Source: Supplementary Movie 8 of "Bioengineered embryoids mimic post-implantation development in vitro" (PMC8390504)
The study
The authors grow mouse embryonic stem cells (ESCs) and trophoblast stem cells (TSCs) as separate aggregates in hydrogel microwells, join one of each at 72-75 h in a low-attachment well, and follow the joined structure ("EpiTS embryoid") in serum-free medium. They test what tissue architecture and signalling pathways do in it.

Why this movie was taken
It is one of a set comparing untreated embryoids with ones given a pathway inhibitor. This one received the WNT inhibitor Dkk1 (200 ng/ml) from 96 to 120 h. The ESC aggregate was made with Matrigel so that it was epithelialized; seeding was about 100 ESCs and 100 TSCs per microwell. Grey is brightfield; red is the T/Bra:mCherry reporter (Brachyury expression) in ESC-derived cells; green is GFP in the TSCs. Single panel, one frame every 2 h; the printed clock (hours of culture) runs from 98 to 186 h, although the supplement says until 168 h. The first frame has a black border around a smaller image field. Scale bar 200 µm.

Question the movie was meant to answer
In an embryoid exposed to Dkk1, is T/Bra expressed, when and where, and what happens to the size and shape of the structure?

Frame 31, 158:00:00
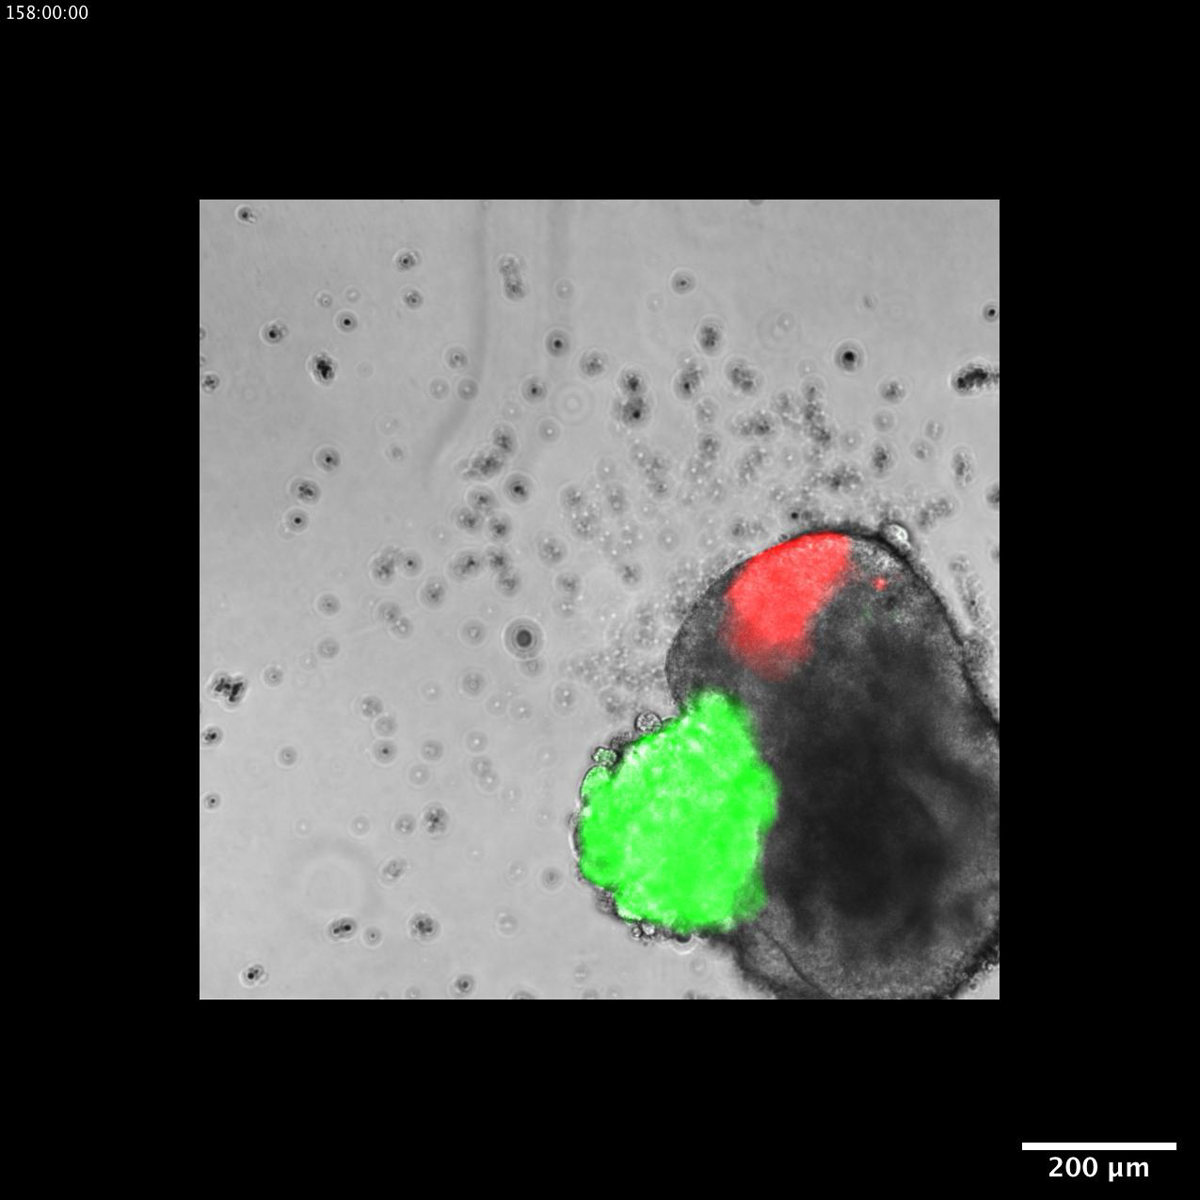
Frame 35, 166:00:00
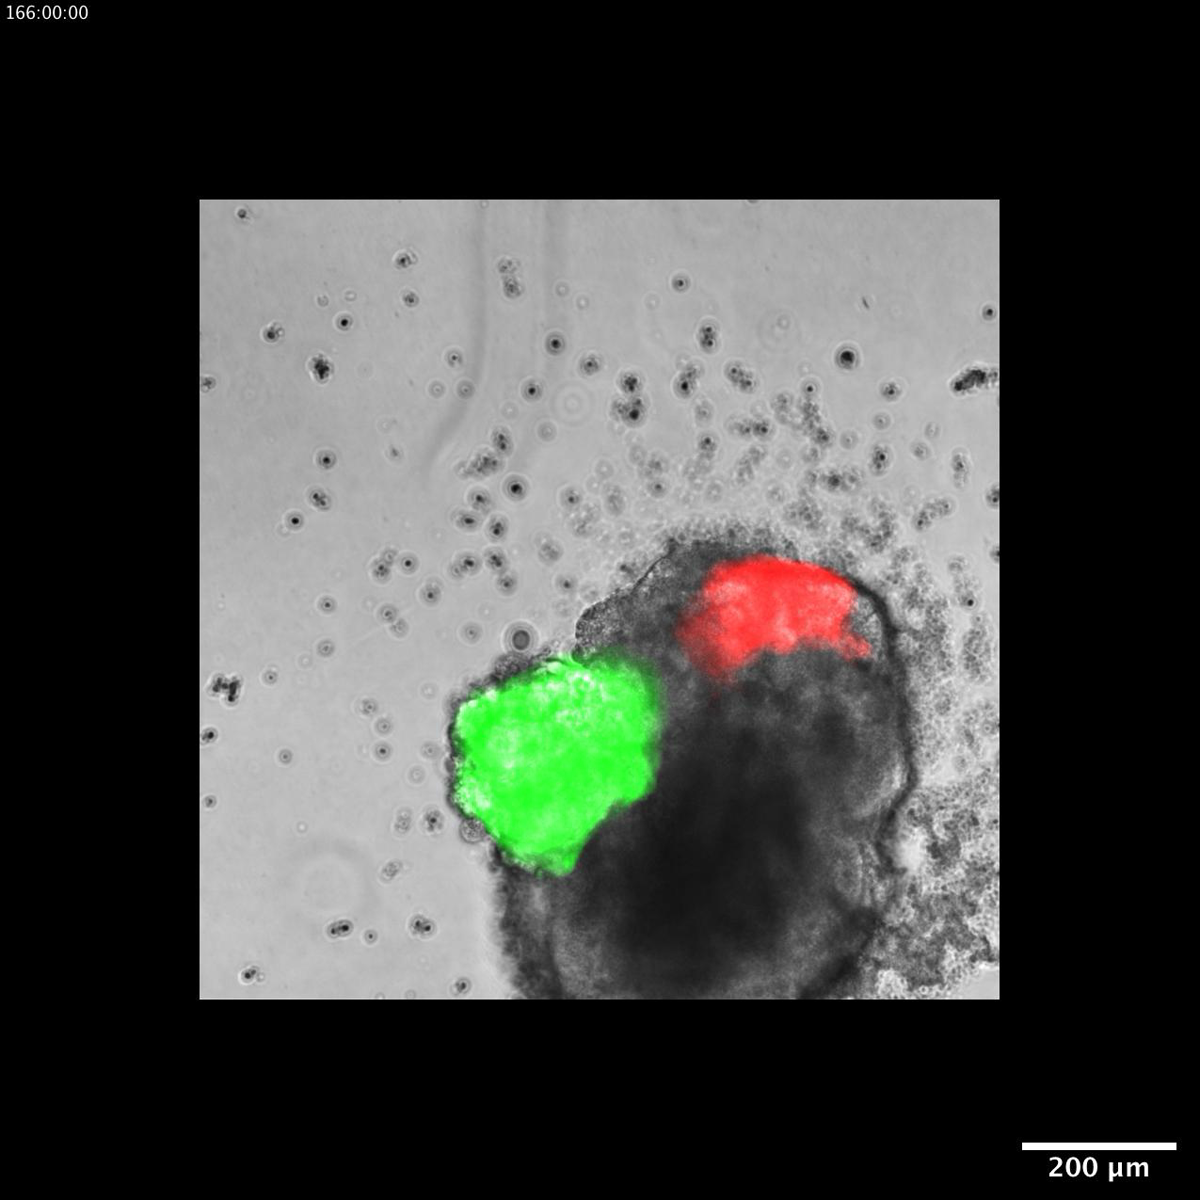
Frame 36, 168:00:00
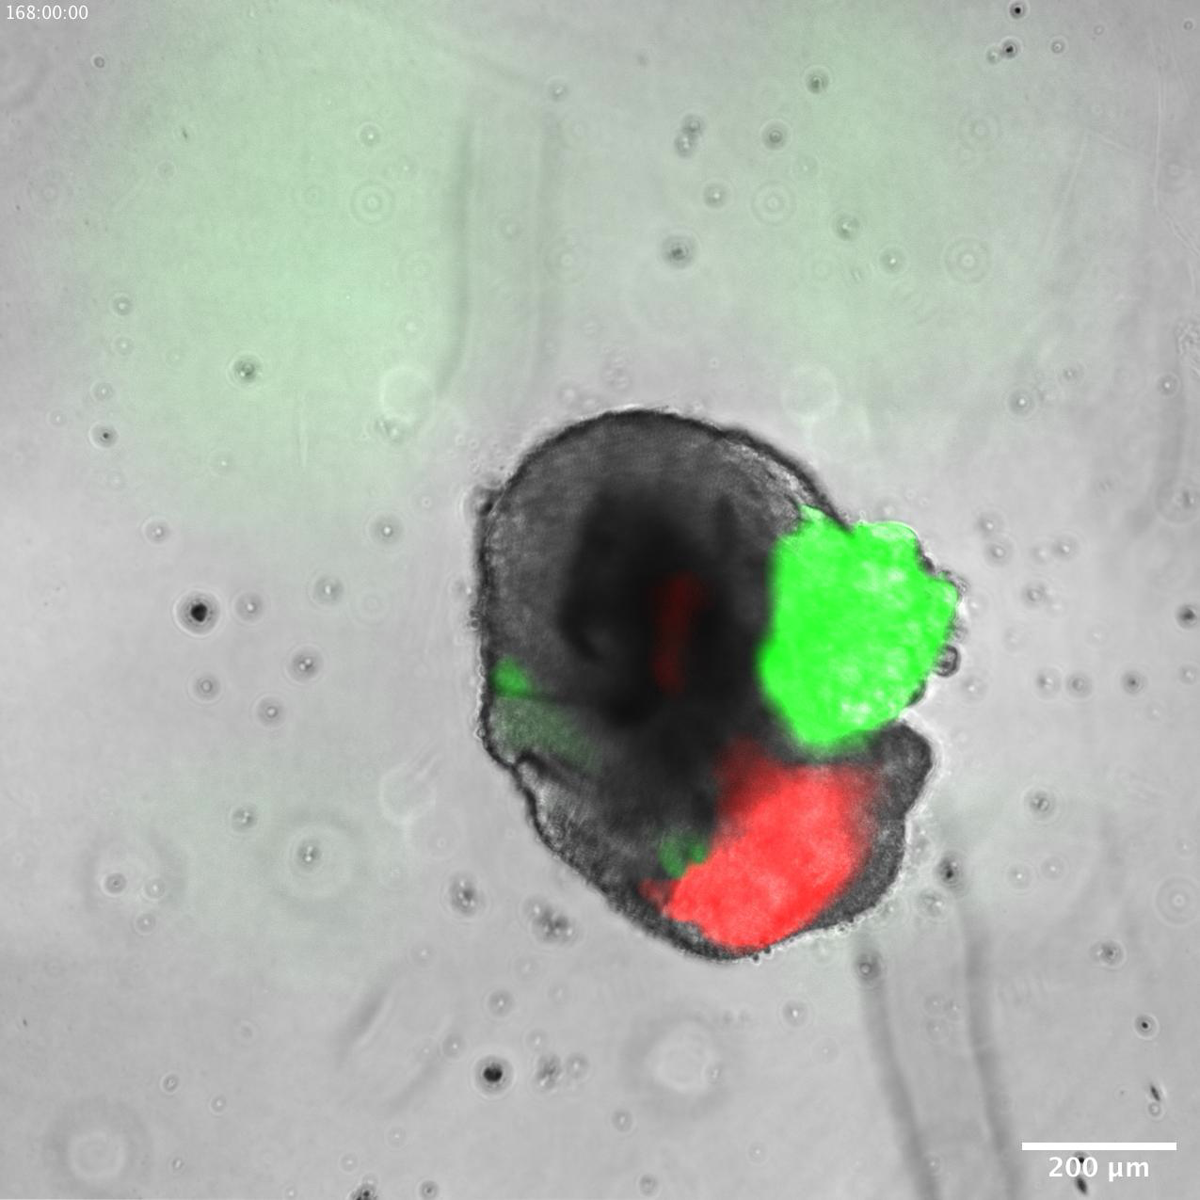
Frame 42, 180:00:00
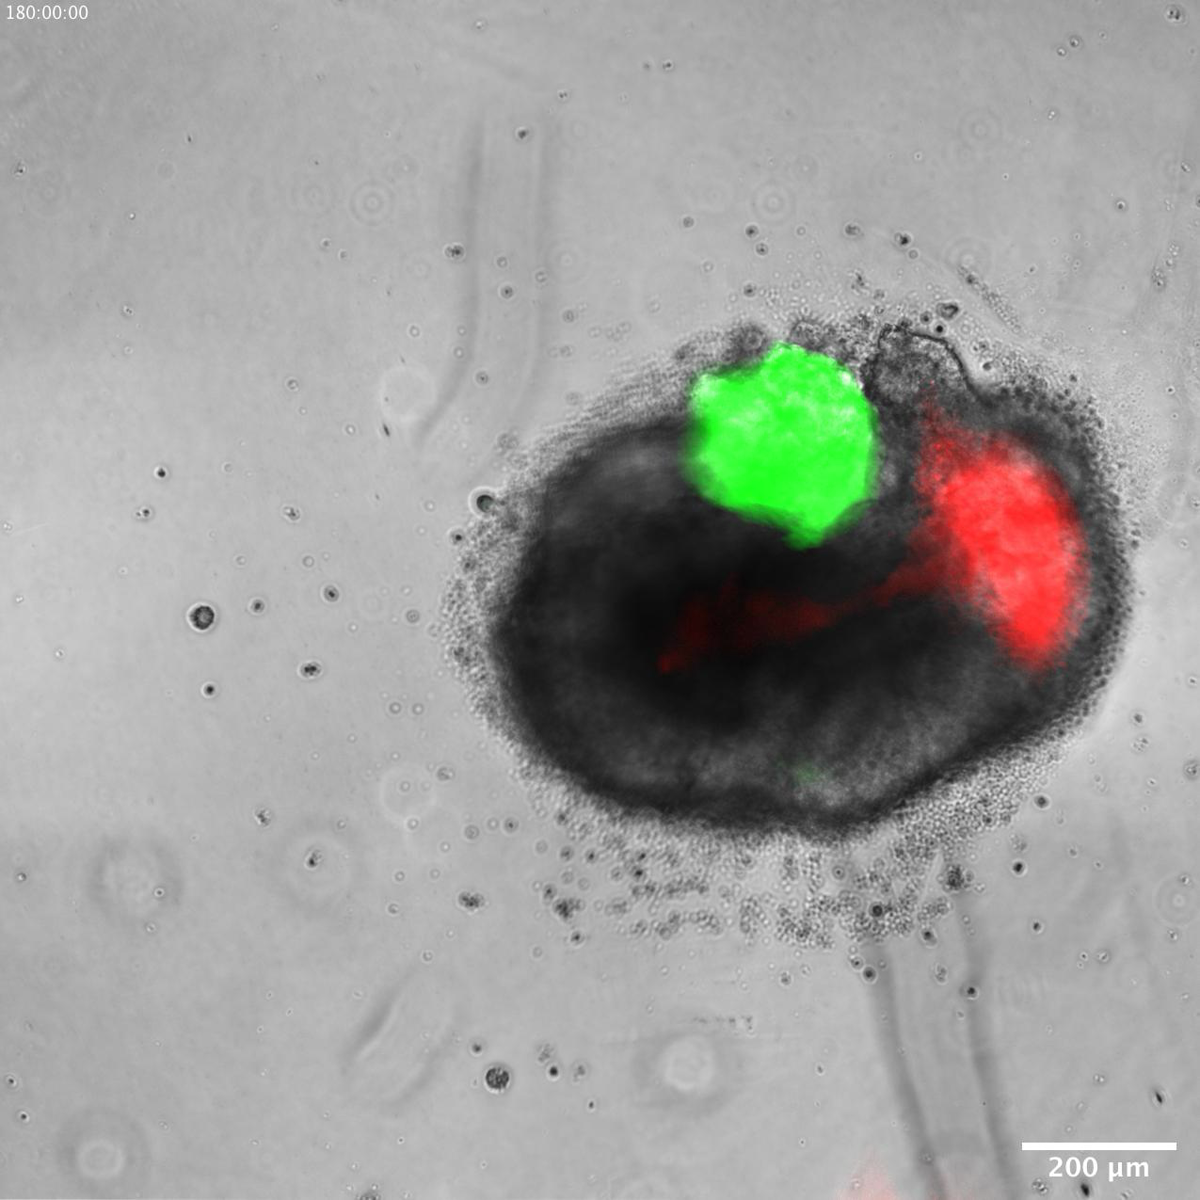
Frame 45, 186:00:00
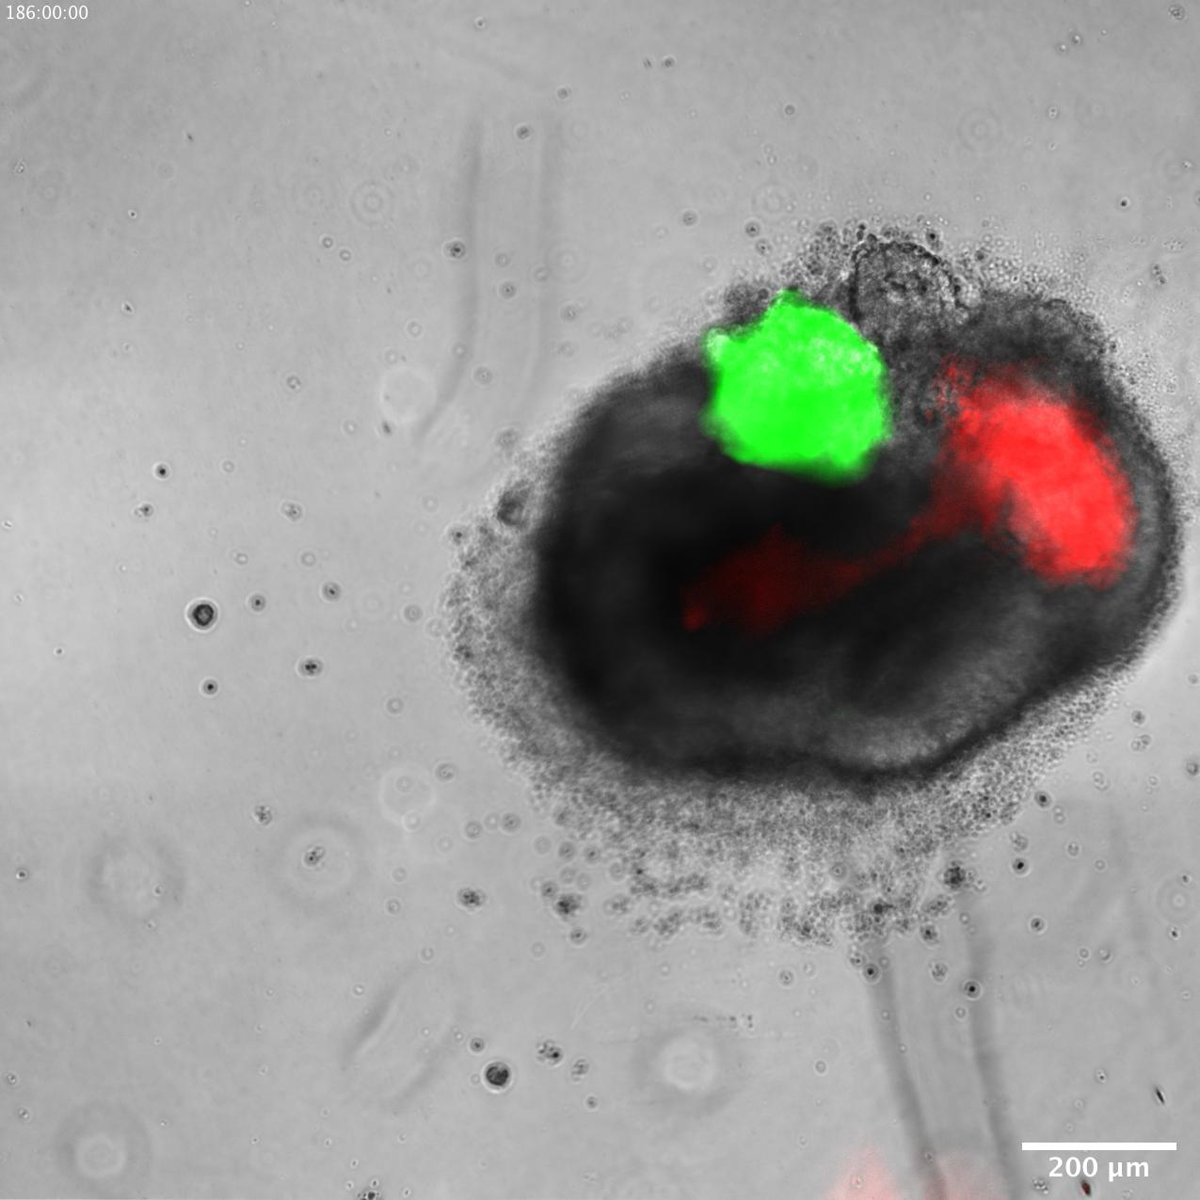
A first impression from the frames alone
A T/Bra-positive strand runs from the pole along the long axis into the core. Frames: an isolated inner T/Bra strip is present at 168 h. Patches bridge it to the pole from 174 h, and a continuous strand is seen from about 182 h, keeping its orientation while the embryoid holds still. An axial T-positive rod behind a broad T-positive pole resembles the streak/axial-mesoderm layout (established knowledge). It forms without a narrow outgrowth, so internal axial organisation may proceed while external elongation fails (inference). Because the strip is seen first away from the pole, it may arise in place or enter view from depth rather than grow out of the pole.

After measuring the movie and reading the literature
Inner Brachyury stripe, seen in untreated embryoids too
In one mouse embryo model, a stripe carrying the Brachyury reporter shows up in the dark core as a separate patch and looks joined to the bright end 8-16 hours later, but the untreated embryoids filmed also have inner reporter signal and the paper already describes similar stripes.

First, what could not be tested: no FOXA2 or NOTO stain, no depth, no cell tracking, no reporter-free control, and no reliable treatment label. As decoded here, Supplementary Movies 9 (Lefty) and 10 (Noggin) are identical to the first 36 frames of Movie 8 (Dkk1). Whether that is a publication or decoding error is unknown, so nothing here can be attributed to Dkk1.

What is seen, in one embryoid: core tissue at the relevant distance was in the field and without red through 166 h. At 168 h an isolated strip, 177 by 64 µm, lies in the dark core. The gap to the pole in frames 36-39 is present even at the lowest threshold; it closes at 176, 180 or 184 h depending on threshold. By 186 h the strand reaches about 390 µm from the pole edge and lies within 20 degrees of the long axis, while the embryoid grows but becomes rounder. It has no green counterpart, the overlay is additive, and equally dark tissue nearby has no red, so neither broadband autofluorescence nor the overlay explains it.

What counts against a growth story: the strip appears exactly when the field changes, the embryoid is turned and the visible pole nearly doubles. Its area then halves over the next frames before rising. Dim red is clipped to zero. Local activation, ingrowth, and a change of pose or focus all remain open; the strip's first appearance cannot decide between them.

Repeats: inner T/Bra signal is present in 3 of 3 independent other embryoids, none given an inhibitor: a long band in Movie 5, strands in non-epithelialized Movie 6, a broad tongue in Movie 7. A detached late core patch that later joins the pole is seen in 1 of 3, Movie 7, and there the join comes and goes with frame and threshold. Movies 6 and 7 also have red in the core early, so retained reporter in dying cells stays a rival.

The source paper already describes a T/Bra stripe trailing the tip, shows one at 168 h in Fig. 4a, and reads T/Bra+ FoxA2+ tissue along late embryoids as notochord or anterior mesendoderm. Supplementary Fig. 8 could not be opened. The reader's axial-mesoderm reading is reasonable but ordinary and untested in this embryoid. What is left is a small lead on timing, from one embryoid; the duplicated footage matters more to anyone reusing these movies.

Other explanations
Mechanism and artefact rivals; they overlap, so the numbers do not sum to one.
(1) Local activation in the core, later meeting the pole: 0.25. For: the gap at frames 36-39 survives the lowest threshold; core tissue was in field and negative to 166 h. Against: onset falls in the handling frame; the display floor is clipped to zero, so dimmer signal is lost.
(2) Migration or ingrowth from the pole: 0.2. Untested; order of appearance does not favour it, and 2-h widefield frames cannot track cells.
(3) Pose or focus change, or a polar fold overlying the core: 0.25. For: discontinuity at frame 36 and the initial fall in strip area. Against: handedness of pole and TSCs is unchanged (inference); later area gain in frames 42-45 occurs in a nearly still embryoid.
(4) Red from dying or retained-reporter core cells: 0.15 (raised from 0.1). For: in Movies 6 and 7 diffuse red sits in the dark core early, and late patches lie in the darkest tissue. Against: no green, elongated shape, axial alignment, similar dark tissue without red.
(5) Overlay artefact in which red shows only where grey is dark: below 0.03, rejected by a check.
(6) Dkk1-specific effect: 0.05; no valid treated comparison.

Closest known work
PMC8390504 (source, opened): same system and same reporter; inner T/Bra stripe, FoxA2 co-expression under Noggin, notochord-like reading. Left over: the timing (separate patch first, apparent bridge 8-16 h later) in one embryoid that does not elongate. PMC5702072 (passages opened): gastruloids, Dkk1 pre-treatment delays T/Bra; no inner strand in the passages read; it states that gastruloids lack prechordal plate and anterior mesendoderm. PMC11735409 (passages opened): notochord in human trunk models after timed NODAL/BMP inhibition; different species and treatment. PMC12485718 and PMC8722351: abstracts only.

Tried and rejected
Dkk1 versus Lefty versus Noggin comparison: impossible, Movies 9 and 10 equal frames 1-36 of Movie 8 (mean difference 0.0). My earlier statement that untreated embryoids show the same sequence was too wide: only Movie 7 (1 of 3) shows a detached patch then joining, and its joining reverses in frames 42, 44 and 45 depending on threshold. My earlier single bridge time of 180 h was threshold-bound; it is 176-184 h. My earlier '3-5 fold' growth depended on the start frame; from frame 36 it is 2.3-fold at red >2 (11,900 to 27,400 µm²) and 2.6-fold at red >8. Movie 7 numbers in checks are contaminated by a red fibre and are not used; a check opens by 15 px to reduce it, but bright detached pieces there are fibre remnants. A check returned nothing. A check part B was cut off at frame 39. Overlay blend artefact: tested and rejected. Gain step at 168 h: polar mean red unchanged at 149-150. Red patch at the lower image edge, frames 41-45: outside the embryoid, excluded.

